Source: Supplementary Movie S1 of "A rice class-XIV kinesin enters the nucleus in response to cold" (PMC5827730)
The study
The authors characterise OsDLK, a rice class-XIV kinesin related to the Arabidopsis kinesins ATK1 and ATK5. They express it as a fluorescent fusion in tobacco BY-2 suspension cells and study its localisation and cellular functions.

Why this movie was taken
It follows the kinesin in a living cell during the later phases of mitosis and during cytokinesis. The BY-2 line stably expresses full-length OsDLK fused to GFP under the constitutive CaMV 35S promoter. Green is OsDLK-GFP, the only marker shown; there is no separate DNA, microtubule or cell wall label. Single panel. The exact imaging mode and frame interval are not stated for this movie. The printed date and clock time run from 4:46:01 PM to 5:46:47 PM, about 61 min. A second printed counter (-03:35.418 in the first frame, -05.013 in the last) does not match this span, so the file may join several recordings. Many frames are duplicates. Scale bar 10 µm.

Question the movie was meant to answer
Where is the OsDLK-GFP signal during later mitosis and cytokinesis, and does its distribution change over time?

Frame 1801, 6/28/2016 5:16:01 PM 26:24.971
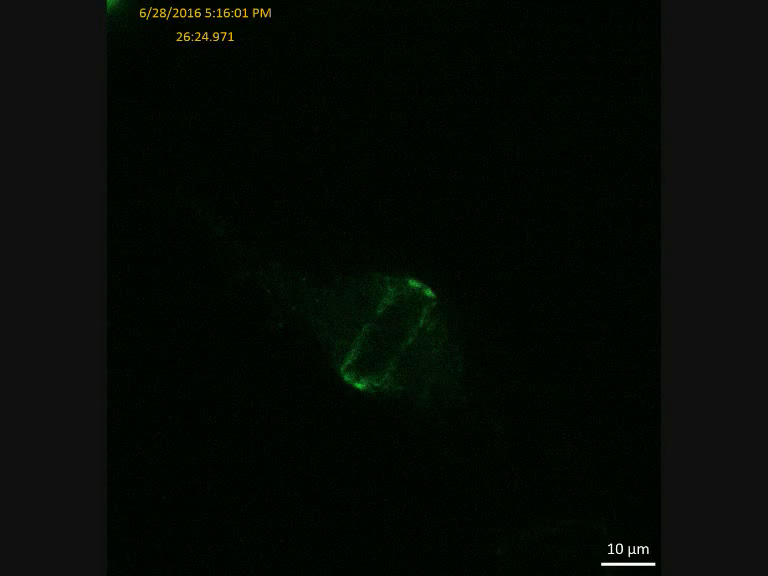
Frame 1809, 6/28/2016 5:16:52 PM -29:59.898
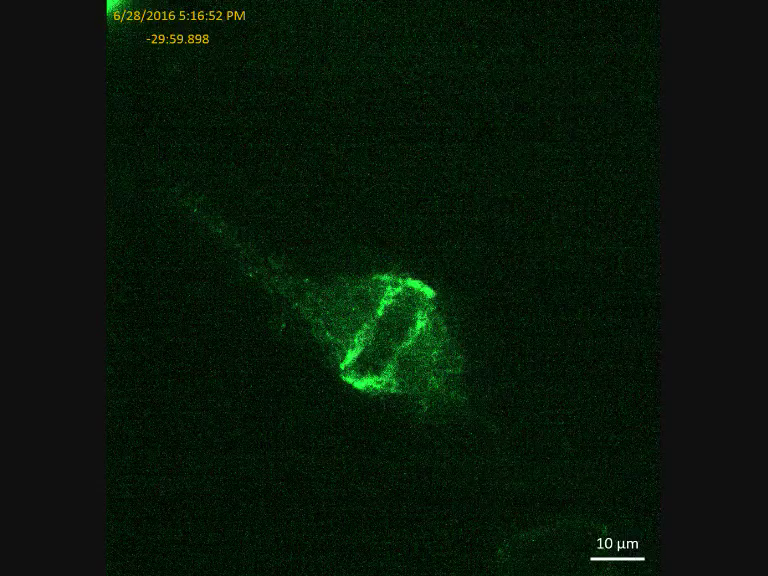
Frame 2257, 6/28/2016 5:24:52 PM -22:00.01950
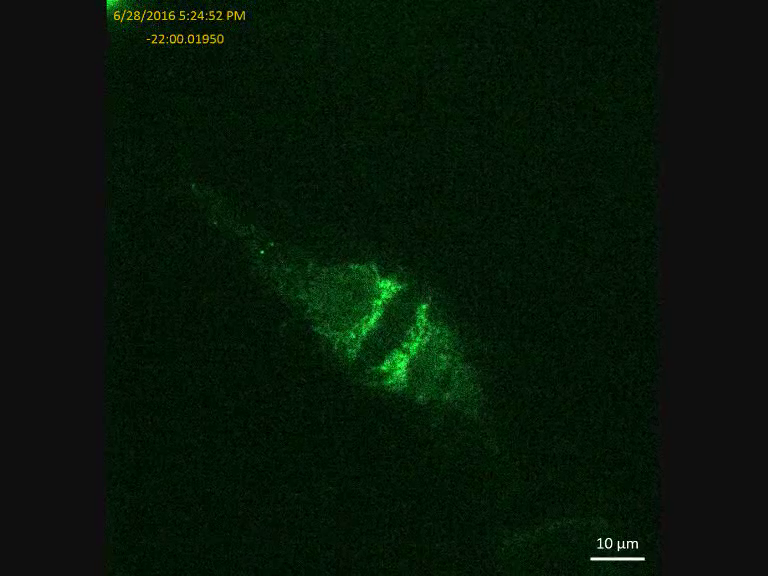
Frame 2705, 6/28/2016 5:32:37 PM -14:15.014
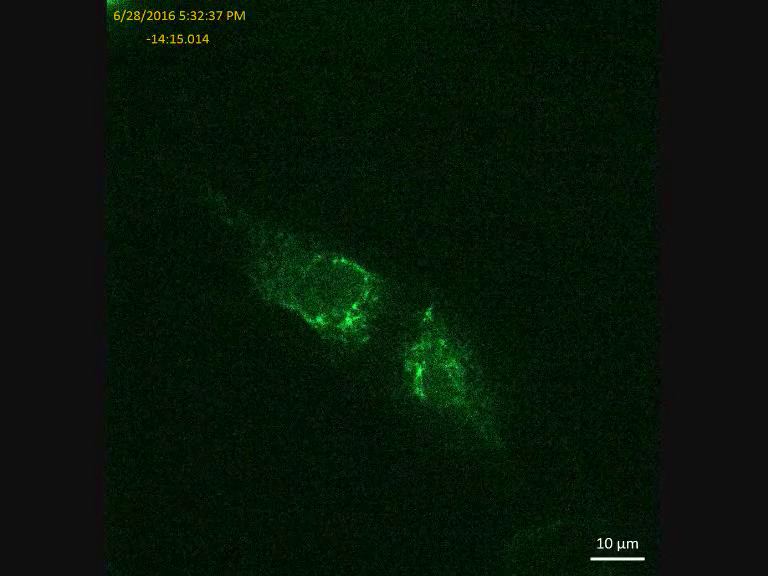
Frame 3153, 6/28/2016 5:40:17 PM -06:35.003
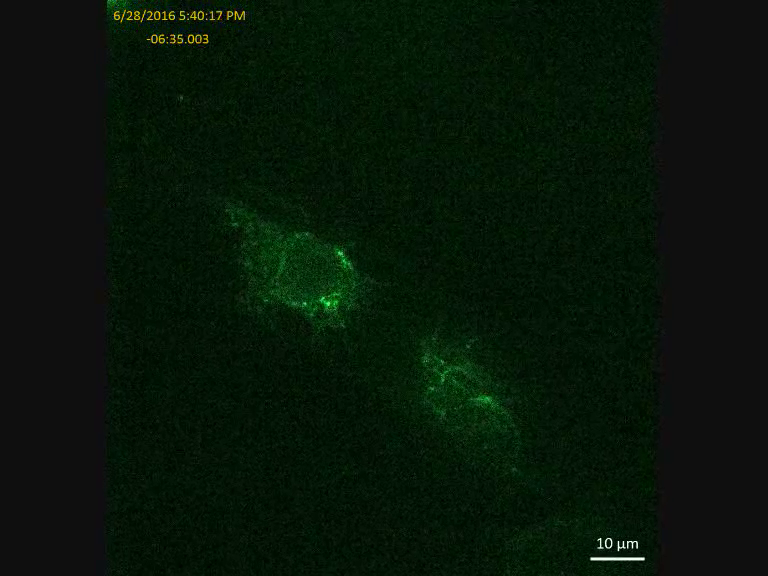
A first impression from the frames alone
One OsDLK point stays almost fixed near the former phragmoplast edge while the rest of the second daughter's band retreats, as if it were a tether. Seen: the end of this daughter's plate-facing line (from about 5:22) and the bright isolated point that replaces it (about 5:27-5:36) keep nearly the same position, shifting only about 1-2 µm by eye. Meanwhile the rest of the band breaks up and moves away, leaving a tapering connection. The point fades around 5:36-5:38, in the same period that the depleted gap widens further. It lies within a few µm of where the cortical remnant ended at 5:16-5:19. Inference: a microtubule bundle may anchor the nucleus or its cytoplasm to the cortex near the division site, with OsDLK concentrated on it, and its release may allow further nuclear movement. A passive cytoplasmic strand stuck at the wall corner would look similar.

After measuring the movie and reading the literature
Kinesin spot stays put as nucleus leaves
In the one dividing tobacco cell filmed, one bright spot of a rice motor protein stays nearly still beside the new wall for about seven minutes while the rest of that daughter's signal withdraws, but the sister cell, which has no such spot, withdraws about as fast, so there is no clear sign that the spot holds anything back.

This is one event: 1 of 4 line ends, in 1 of 2 daughters, in the only dividing cell filmed. Tubulin, membrane, nuclear label, z-stack and laser cutting are all missing, so the cause is untested.

After the phragmoplast has flattened, each daughter keeps a line of OsDLK-GFP facing the new wall. The lines break up as the daughters withdraw. In daughter 2 the upper end does not withdraw with the rest. It thins at about 10 min after 5:16:52, and a compact bright point then occupies almost the same position, joined to the body by a tapering link.

The observation holds. Over 12-17.5 min the point drifts at 0.19 µm/min while the plate-facing edge retreats at 0.62 and the signal centroid at 0.71 µm/min. Drift of a neighbouring cell is 0.2 px or less. Corrections: the point lies about 4.5 µm from the flattened remnant's outer end and is better seen as the end of the daughter's own line; the brightness gap at 10.3 min leaves its continuity open; and before fading it moves toward the daughter at about 0.64 µm/min from 17.5 min.

The tether idea predicts that the daughter is held back while the point is fixed and advances when it goes. No sustained advance follows. The centroid of daughter 2 moves fastest while the point is fixed, then at 0.38 and 0.25 µm/min. The sister, without a point, gives 0.79, 0.43 and 0.48. The measure does detect the acceleration both daughters share at about 12 min. Two results go the other way: in 2-min windows daughter 2 rises from 0.35 to 0.69 µm/min at 20-21 min, and its front speeds from 0.27 to 0.55 after 21 min. Swings of that size occur at other times and in the sister, so a small release is neither shown nor excluded.

The best reading is ordinary: a strand or microtubule bundle stays beside the new wall, carries OsDLK, and later retracts, without clearly setting the daughter's pace. A left-behind band remnant and a curved rim leaving focus remain open; daughter 2 dims as the point starts to move.

Published Figure 3 contains the point, unmarked; the text reports only trailing-edge enrichment and its levelling. The supplementary figures could not be opened. The nearest known result, long-lived microtubule-cortex attachments after cytokinesis in Arabidopsis, leaves as new only a kinesin-14-marked example in one cell. Movie S2 shows interphase cortex and cannot test repetition.

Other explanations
1. Phragmoplast or plate-facing-band remnant left in place (about 20%). For: same position as the band's end, gradual fading, present at only 1 of 4 ends. Against: brightness dip at 10.3 min then recovery to band-level brightness, and late inward movement.
2. Top of a curved cytoplasmic or nuclear rim passing through a single focal plane (about 15%). For: no z-stack; daughter 2 dims from about 46 to 33 units at 16-19 min while daughter 1 stays near 41-44, and its inner disc changes appearance around frames 2857-2905, after the point starts moving. Against: near-steady position for about seven minutes; daughter 2 sharpness stays 0.16-0.19 with no clear trend.
3. Load-bearing tether whose release lets the nucleus advance (about 8%). For: the brief rise at 20-22 min. Against: no sustained acceleration, fastest motion while the point is fixed, similar curve in the sister.
4. Stage drift, splice or noise (under 2%). Excluded by registration and contrast.

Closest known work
Nearest: PMC5997327 (passages opened). After cytokinesis in Arabidopsis root cells, microtubules from the nuclear surface attach to the cortex at long-lived sites with little lateral movement, enriched in CLASP. Same: a stationary spot linked to the perinuclear region after division. Differs: CLASP and tubulin markers, meristem cells, attachment followed for minutes, not during nuclear departure. Left as new: only a kinesin-14-labelled point in one BY-2 cell, with attachment unproven.
PMC3212562 (passages opened): gamma-tubulin complexes and microtubules gather at edges of new cross-walls after phragmoplast dissolution. Similar place and time; differs in marker and organism, no nuclear motion test.
PMC9380777 (passages opened): ATK1 and ATK5 on spindle and phragmoplast microtubules; the passages read describe no later point.
PMC5827730 (source, opened): shows the point without comment.
PMC4171706 (abstract only): myosin VIII links phragmoplast microtubules to the cortical division site, an earlier stage.

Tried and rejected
Repetition in Movie S2: wrong stage. Drift or splice as the cause: rejected. Same feature at the other three line ends: not found. Half-height edge tracking at late times and for other offsets was noisy and jumped between structures, so the centroid was used for the speed test. The daughter 2 front measure (5th percentile) goes 0.56, 0.27, then 0.55 µm/min at 12-17.5, 17.5-21 and 21-25 min, a rise at the point's loss that the centroid does not show; daughter 1's front gives 0.36, 0.62 and 0.63. Short-window speeds around 20-23 min are mixed: a rise in daughter 2 at 21 min, then a fall after 22 min. The LoG track after about 23 min follows noise and was not used. No reliable nuclear-centre track was obtained because the dark disc in daughter 2 becomes ambiguous after about frame 2857, and the cell outline could not be seen. Seven further literature searches gave no report of such a point.

